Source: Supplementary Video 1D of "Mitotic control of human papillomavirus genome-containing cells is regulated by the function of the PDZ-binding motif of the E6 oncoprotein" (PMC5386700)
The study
The authors put complete HPV18 genomes into primary human foreskin keratinocytes, either wild type or a mutant (E6ΔPDZ) whose E6 protein lacks its C-terminal PDZ-binding motif, and compare how the cells divide.

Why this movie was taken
It is one of four example movies of keratinocyte colonies, two per genotype; this one should be wild-type HPV18. Cells grow on plastic over γ-irradiated J2-3T3 mouse fibroblast feeder cells, so not every cell in view need be a keratinocyte. Label-free phase contrast, single panel, grey levels only, no fluorescent marker; Cell-IQ system, 10x magnification, 37°C, 5% CO2. Images were taken every 7 min over a 16 h session; the part shown here is not stated, and many file frames are repeats. The legend says a red circle identifies the cell of interest. No scale or donor given.

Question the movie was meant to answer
How does a keratinocyte carrying this HPV18 genome go through mitosis, in timing, geometry and outcome?

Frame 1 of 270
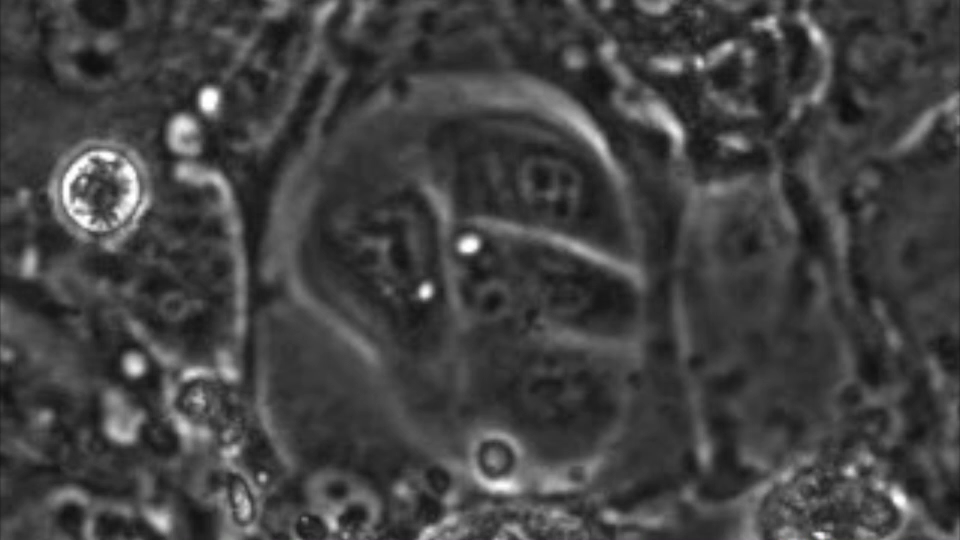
A small colony of human keratinocytes, presumably carrying wild-type HPV18 genomes, sits tightly packed within a smooth common border, with granular, irregular cells around it that are probably irradiated fibroblast feeders, which support growth but cannot divide. At least four flattened colony cells meet along narrow, phase-bright boundaries.

All of them appear to be in interphase. The clearest, uppermost cell is spread against its neighbours and has an intact-looking nucleus with dark nucleoli, structures that normally disassemble as mitosis begins. No colony cell has rounded up or shows a metaphase plate. The bright, round cell outside the colony could be mitotic or dying and detached; one frame cannot decide. No circle yet marks the cell of interest.

From other work, HPV E6 and E7 keep keratinocytes cycling by disabling p53 and Rb control. High-risk E6 also uses its C-terminal motif to bind PDZ proteins such as Dlg and Scribble, polarity scaffolds that in other epithelia help position the spindle. A dividing keratinocyte should round up, align its chromosomes, separate them and cleave into two daughters that respread. The movie tests how long this takes, along which axis, and whether it yields two viable daughters. Viral proteins themselves are invisible here.

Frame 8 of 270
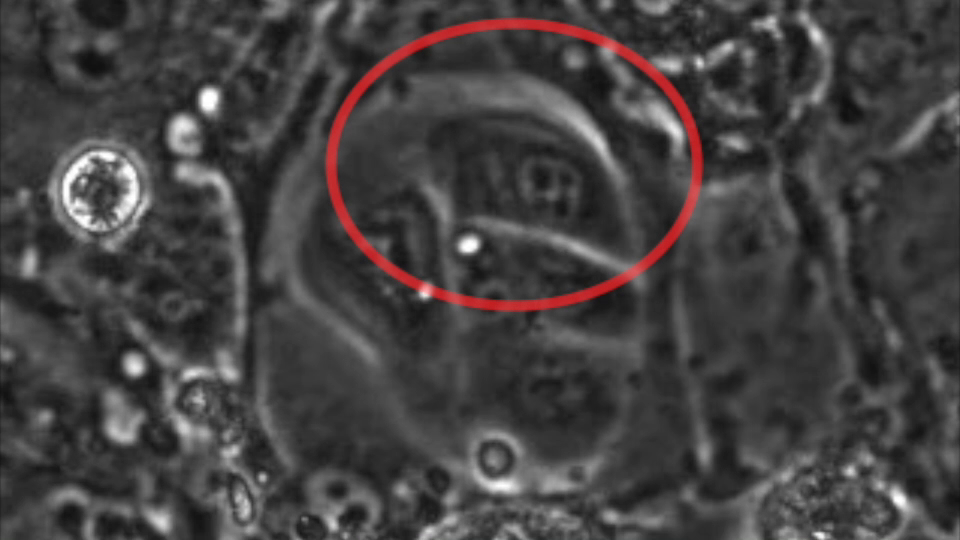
The colony has not changed: every cell keeps its outline, contacts and nuclear detail, and these frames probably repeat a single exposure under a marker that fades in. They therefore say nothing about how long interphase lasts and should not count toward mitotic timing.

What is new is the identity of the cell of interest. The circle centres on the uppermost keratinocyte, though it also takes in parts of the two cells bordering it. That keratinocyte is still in interphase, flat against its neighbours, with dark nucleoli inside a defined nucleus, so it has not visibly begun rounding or chromosome condensation. It could be in G2, but phase contrast cannot separate G2 from G1 or S.

The authors presumably picked it knowing that it later divides. Its starting geometry is a broad cell with a free outer edge on one side and neighbours on the others, a useful reference for judging the later division axis.

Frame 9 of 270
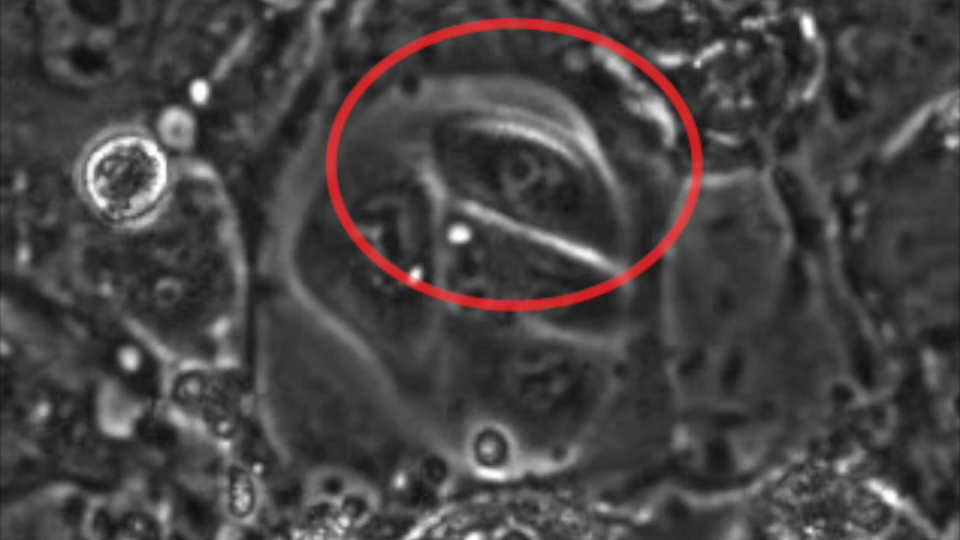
The circled keratinocyte is starting to pull itself in, probably the first step of mitotic rounding. Its body has become a narrower, darker lens. The border with the neighbour below is now straighter and brighter, and a second bright arc has appeared inside the old outer margin, as expected if the cell edge is thickening and drawing inward. In other cells, early mitosis loosens focal adhesions and builds a contractile actomyosin cortex. Ordinary shape change or a small focus shift could also contribute.

The nucleus now shows one clear ringed nucleolus instead of several nucleolar spots. This fits early nucleolar disassembly in prophase, but one nucleolus remains and no chromosome plate is visible, so nuclear envelope breakdown has probably not happened. The neighbours remain flat, so the change is specific to this cell.

The round cell outside the colony has shifted against its neighbour without forming a plate or furrow, which favours a loosely attached or dying cell, though mitosis is not excluded.

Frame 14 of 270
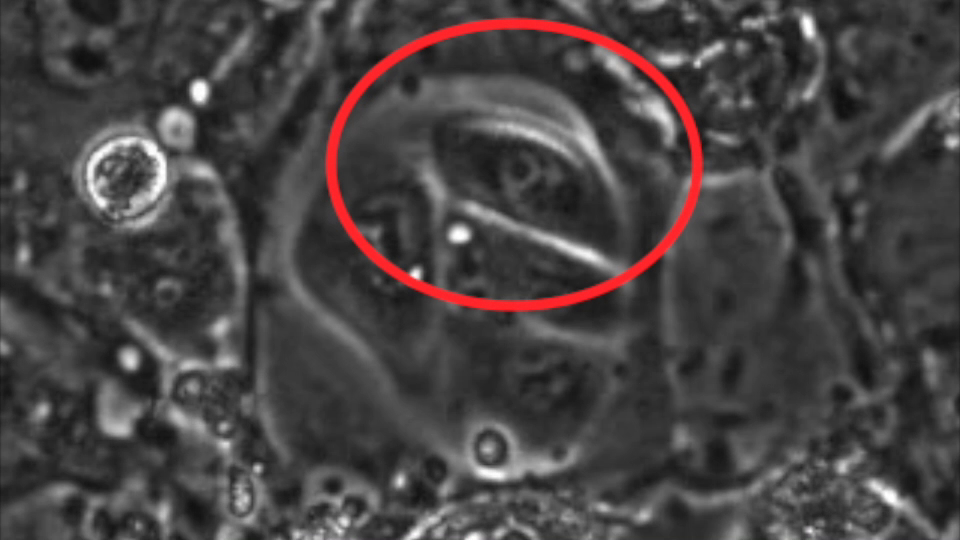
The circled keratinocyte has not advanced. It keeps the same lens shape, the same straight, bright border with the neighbour below and the same ringed nucleolus, and the surrounding cells are equally unchanged. Because even fine granules stay fixed, these frames are almost certainly one exposure repeated, so they show neither a stable prophase nor a mitotic delay and add nothing to the timing.

The evidence for mitotic entry therefore still rests on a single step between two exposures. The cell has narrowed and its edges look thicker, but it remains elongated and wedged against its neighbours, and the persisting nucleolus argues that the nucleus has not yet broken down. Late G2 or early prophase is the likeliest reading, though an interphase cell shifting its edge would look similar. Loss of the nucleolus and rounding in the next distinct exposure would support mitotic entry; respreading would argue against it.

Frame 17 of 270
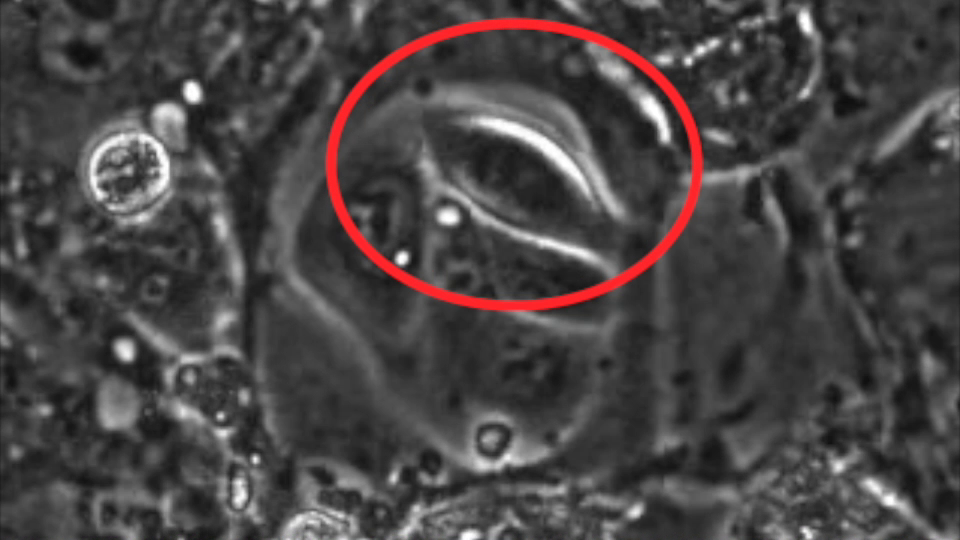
The circled keratinocyte now looks committed to mitosis, probably in late prophase or prometaphase. Its ringed nucleolus has gone, leaving a dark, mottled interior without a clear nuclear outline. This is expected when CDK1 activity shuts down rRNA transcription, the nucleolus disperses and the nuclear envelope breaks down, though phase contrast does not show the envelope directly. Nucleolar detail remains visible in neighbouring cells, so defocus alone is an unlikely explanation.

The cell is also rounding. The arc along its free side is much thicker and brighter, as expected of a steeper, taller edge, and a faint second contour has appeared inside the border with the neighbour below, suggesting that the body is drawing inward there too. A thin margin persists outside the arc, either spread cytoplasm left behind or a neighbour's edge. The body is still lens-shaped, so rounding is incomplete, and no chromosome plate shows the spindle axis yet.

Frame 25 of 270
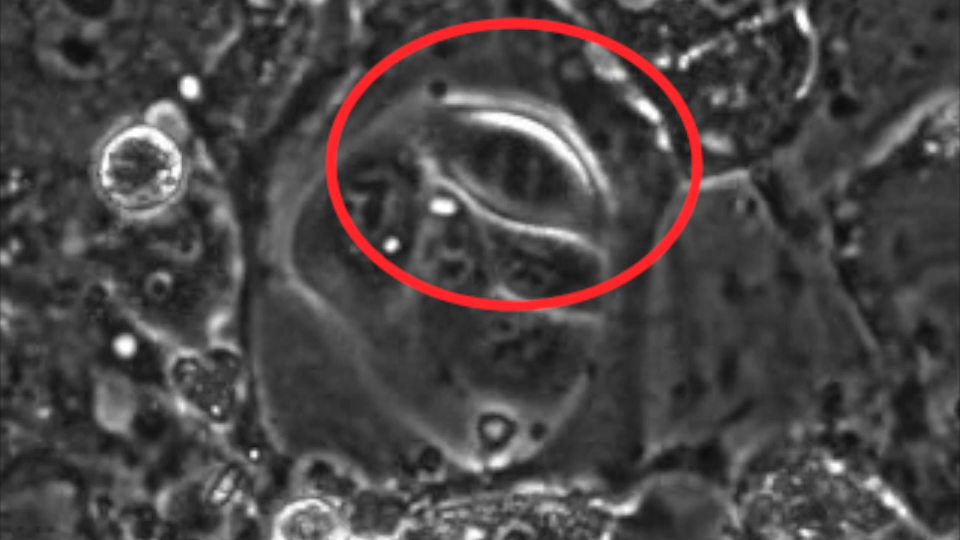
The circled keratinocyte is probably congressing its chromosomes, moving from prometaphase toward metaphase. Its mottled interior now shows faint dark bars running across the short axis of the cell, where nothing was ordered before. Spindle microtubules gathering chromosomes at the equator could produce this dense band. If it is a forming plate, the spindle lies along the cell's long axis, roughly parallel to the border with the neighbour below. The bars are low in contrast and more than one is visible, so the plate and axis remain provisional; no separated chromosome masses or furrow show anaphase.

Rounding continues modestly. The tapered end beside the flat right-hand cell has pulled back, and the body is shorter and fuller, though still confined between its neighbours, whose nucleoli persist in interphase.

The picture changed once in this interval. If each distinct picture is one 7-min exposure, the nucleolus-to-bars sequence took roughly 14 min, with no sign of a stall.

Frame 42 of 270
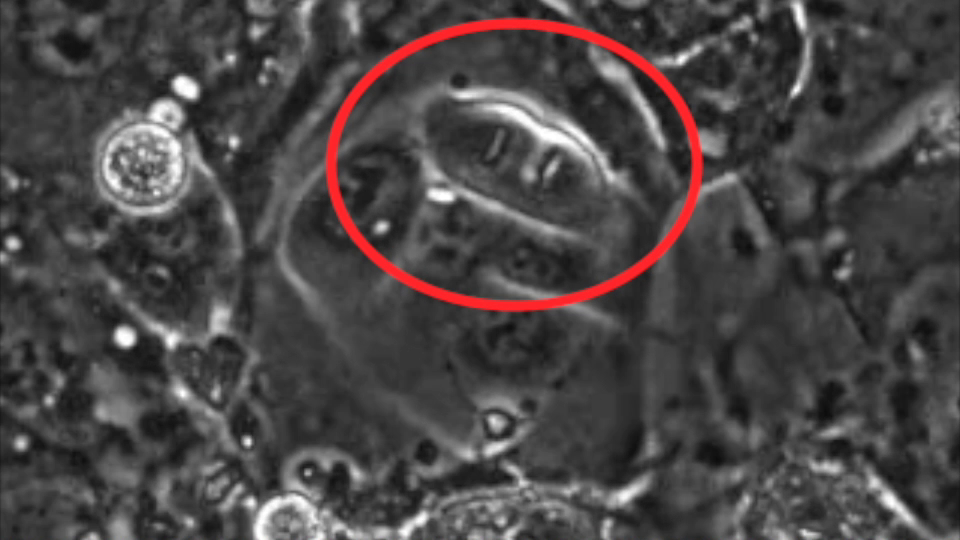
The circled keratinocyte has passed the spindle checkpoint, separated its chromosomes and begun cytokinesis. The provisional bars first resolved into a tight, well-aligned band, a convincing metaphase plate. That band has now become two well-separated, roughly parallel chromosome masses, as expected once APC/C triggers cohesin cleavage and the spindle pulls sister chromatids apart and elongates in late anaphase.

The masses have moved apart along the cell's long axis, roughly parallel to the neighbour below, so the daughters should lie side by side in the colony plane. The free edge now dips between them, probably where RhoA-driven actomyosin is forming the cleavage furrow. The neighbour-facing border shows no matching dip, so ingression looks one-sided so far, perhaps because junctions resist it.

The masses look similar in size. A bright spot between them, nearer the right-hand one, could be furrow membrane or lagging chromatin. If each distinct picture is one 7-min exposure, plate to furrow took about 7 min and the last visible nucleolus to furrow about 28 min, without an obvious metaphase arrest.

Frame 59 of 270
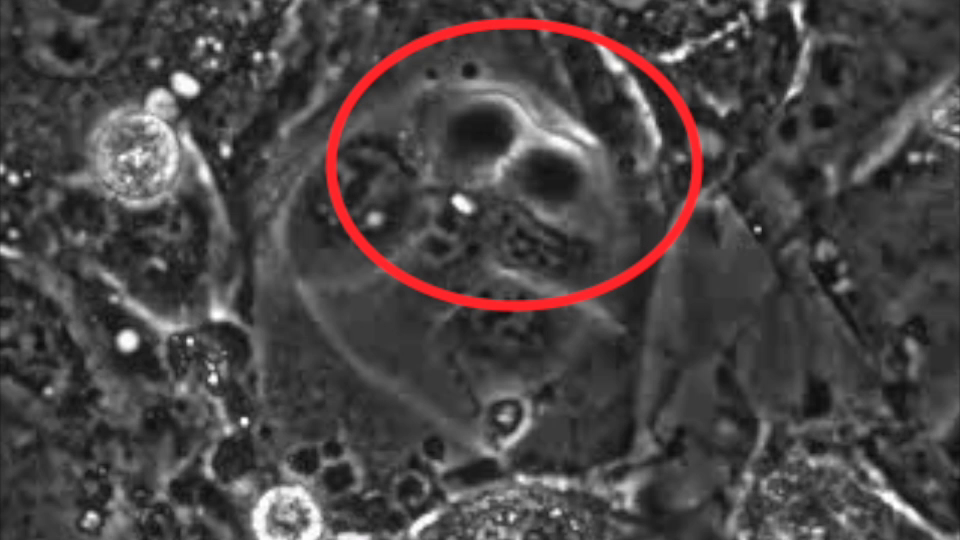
The circled keratinocyte has carried its furrow across the cell and now appears as two compact, rounded daughters, side by side in the colony plane. A bright cleft runs between them from the free edge to the neighbour-facing side, so the ingression that looked one-sided has now reached the junctional side too. The actomyosin ring has probably closed down to a midbody bridge, but abscission cannot be resolved here and may come much later.

The daughters are similar in size, and their arrangement matches the anaphase axis, consistent with a planar, symmetric division. The earlier bright spot lay about where the cleft formed, favouring furrow membrane over lagging chromatin.

Each daughter has a smooth, very dark centre, more likely thick, rounded cytoplasm seen at a slightly different focus than a rebuilt nucleus; chromosomes and nucleoli are not visible. Pale margins around them could be early respreading. If the earlier exposure spacing holds, this step took about 14 min.

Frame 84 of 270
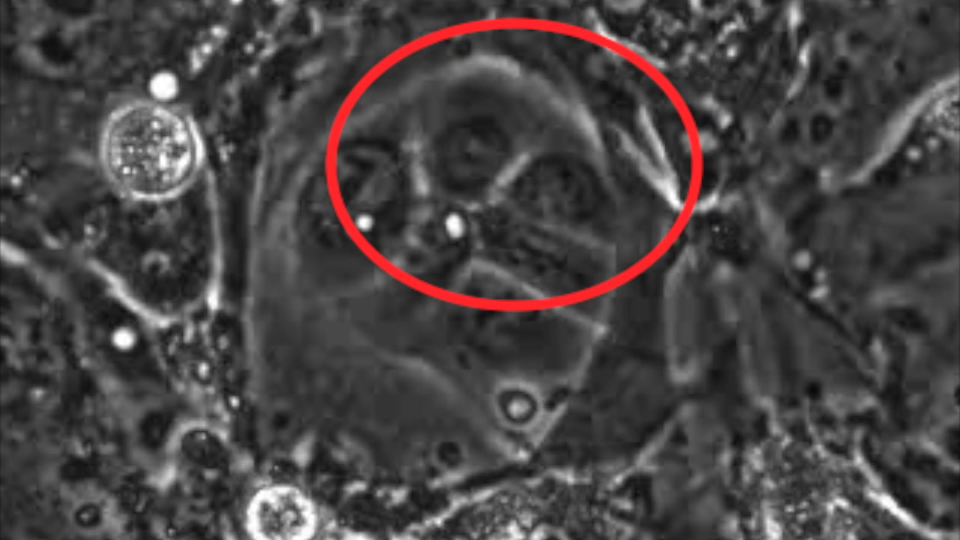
The circled keratinocyte has finished dividing as far as phase contrast can show, and its two daughters are flattening back into the colony. The daughter beside the older colony cell spread first, while its sister, farther along the free edge, stayed compact and dark for longer; now both are flat. This supports reading the earlier dark centres as thick, rounded cytoplasm. Adhesions are probably reforming as CDK1 activity falls and cortical tension relaxes.

Each daughter now has one rounded nuclear outline, with a small central body in the daughter beside the older cell and a mottled interior in the other. This is consistent with nuclear envelopes reforming, chromatin decondensing and nucleoli rebuilding. No extra nucleus or obvious chromatin fragment is visible, though small micronuclei would be missed.

The irregular cleft has become a short, straight border, probably a new cell–cell contact, and the daughters remain side by side beneath a smooth colony edge, so the planar division has held. Abscission remains unresolved. If the earlier spacing holds, respreading took about 21 min, or roughly an hour from the last visible nucleolus.

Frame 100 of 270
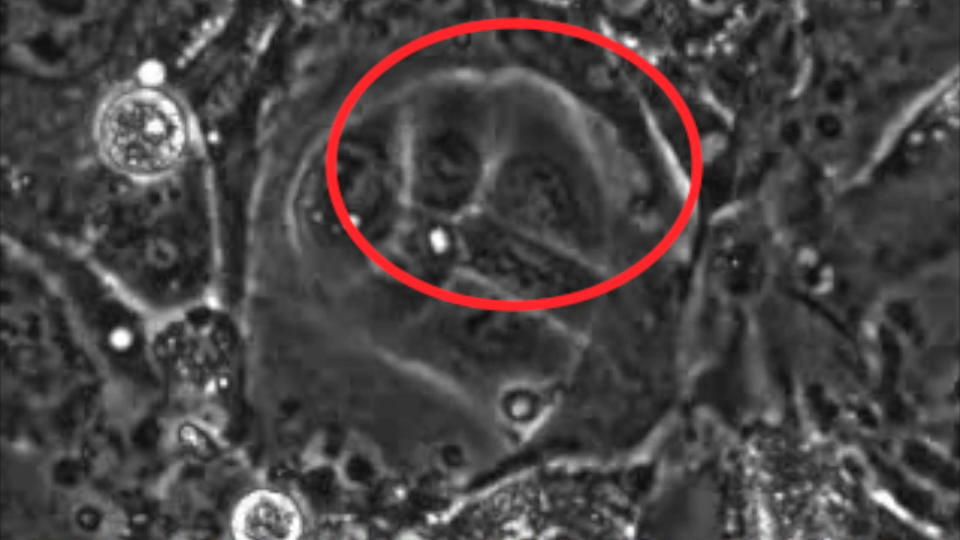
The two daughters are still settling into the colony as separate interphase-like cells, so respreading was not complete at the last note. Their shared border has lengthened from a short oblique bar to a line reaching toward the free edge, which now has a shallow notch where the two cells meet. Cadherin junctions are probably extending along the former cleft, with actomyosin tension pulling the edge inward there. A midbody bridge could still persist unseen.

The daughter farther along the free edge has pushed a thin, uneven margin outward, probably an actin-driven lamella, and its mottled nucleus looks broader, consistent with continuing decondensation. Its sister remains narrower, wedged between this daughter and another colony cell. That difference probably reflects available space rather than an unequal division.

Both nuclei stay single, with no sign of cleavage regression or death. If the earlier spacing holds, this took about 14 min.

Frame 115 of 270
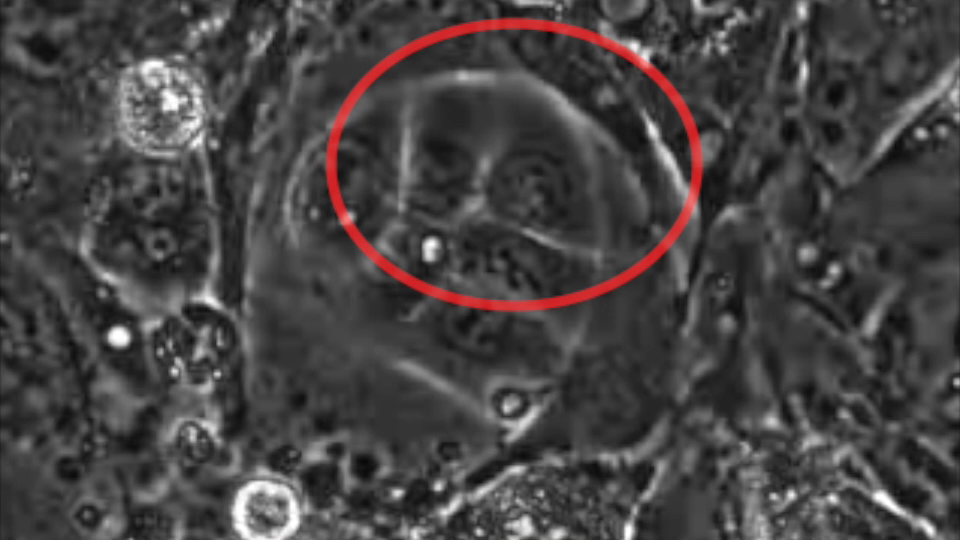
The two daughters are consolidating as separate cells within the colony. The notch where they met at the free edge has largely smoothed into one continuous arc, probably because their junction and shared cortical actomyosin are evening out edge tension. The daughter farther along the edge now has a broader, smoother outer margin, which supports continued lamellar spreading, while its sister remains narrower.

The larger daughter's nucleus now has dark bodies inside a clearer outline, consistent with nucleoli rebuilding. A focus shift seems to have altered nuclear contrast across the colony, so this is weak evidence. For the same reason, the fainter upper part of the daughters' border does not show that they have fused. Each still has a single nucleus.

The round cell outside the colony has neither divided nor respread since the first note, further favouring a dying or loosely attached cell. This step is probably one exposure, about 7 min; the circle then fades over an unchanged picture.

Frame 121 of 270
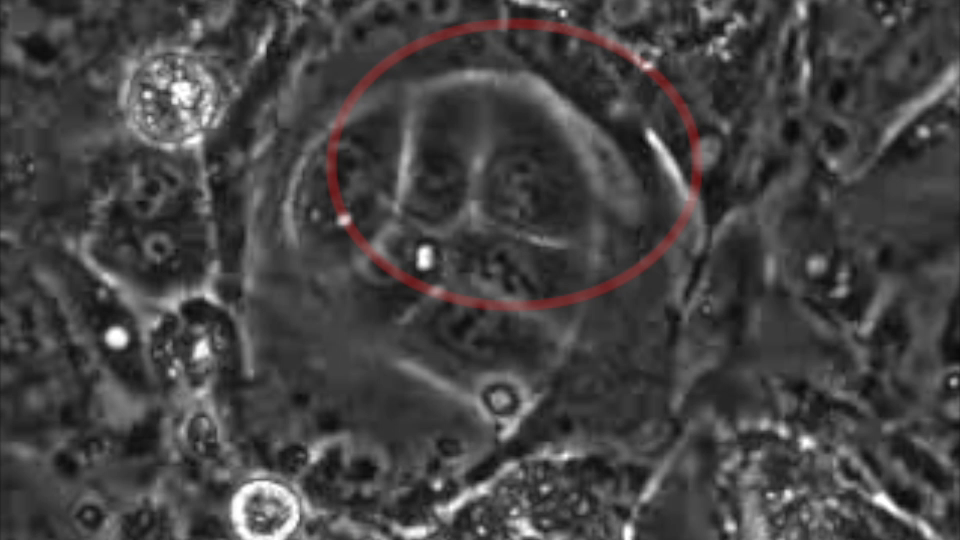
The two daughters remain separate, and their contact now looks more mature. Their border runs almost straight from the free edge to a compact three-way junction with the neighbour below, where it was blurred and kinked before. The newly formed cadherin junction is probably straightening as actomyosin tension balances across the three cells. The clearer upper border also supports the view that its earlier faintness was a focus effect and not fusion.

The larger daughter's outer margin, previously thin and pale, is now a thicker, finely textured band ending in a blunt lobe, without clear outward advance. The lamella is probably ruffling or thickening, so spreading here may be fluctuating rather than steadily extending, although focus could exaggerate this. Both daughters keep a single nucleus with internal detail, and the sister remains narrower.

The picture changed once, probably 7 min. No cleavage regression or death is visible so far.

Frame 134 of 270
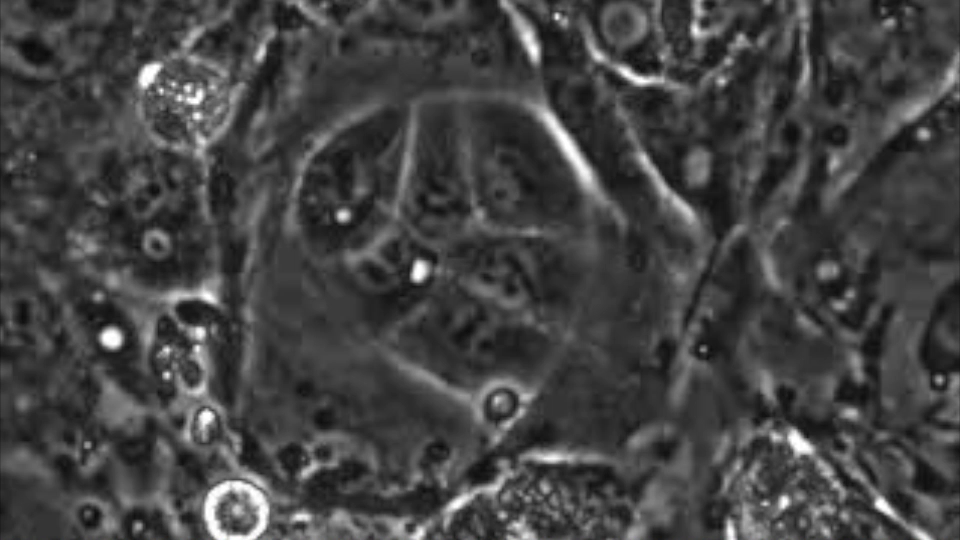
The two daughters now look like settled interphase cells, and the larger one has stopped spreading outward. Its textured outer band has given way to a narrow, bright, almost straight edge ending in a short tail. This probably reflects lamellar retraction as cortical actomyosin takes up tension, and it supports the earlier view that spreading was fluctuating. The colony's free edge has flattened across both daughters in the same way.

The larger daughter's nucleus now contains a distinct ringed nucleolus, much like the mother's before division, and the sister's nucleus shows dark internal bodies. Nucleoli are therefore probably rebuilt, although sharper focus may help reveal them. A thin, continuous border still runs from the free edge to the three-way junction, so the division has held, with no fusion or death.

Cells around the colony changed more than they do between neighbouring exposures. One exposure appears to be missing here, as it was between anaphase and the completed furrow, so this step probably lasted about 14 min and not longer.

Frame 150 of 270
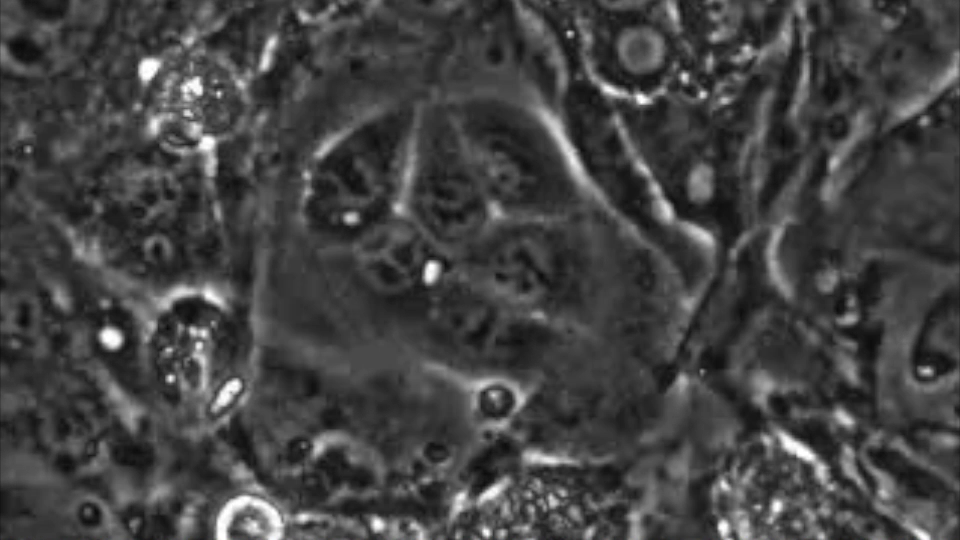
The two daughters remain separate interphase cells, and the narrower sister is now gaining room. Its basal part has widened as the daughters' border tilts and the three-way junction shifts toward the larger daughter, and its nucleus looks broader and rounder, with several dark bodies inside. This supports limited space, rather than unequal division, as the reason it lagged. Actomyosin tension on the shared junctions is probably redistributing area between the cells, though focus may exaggerate the nuclear change.

The colony margin is also being remodelled. The larger daughter's bright edge now runs continuously into the margin of the flat neighbour below, while the cell facing it outside the colony has drawn its side into a rounded lobe. Both edges are probably tightening as a loose contact between them is lost. The "short tail" I described was therefore probably part of this shared margin rather than the daughter's own retraction tail.

The picture changed at least twice, about 14 min if 7-min spacing still applies. Neither daughter shows death, fusion or re-entry into mitosis.

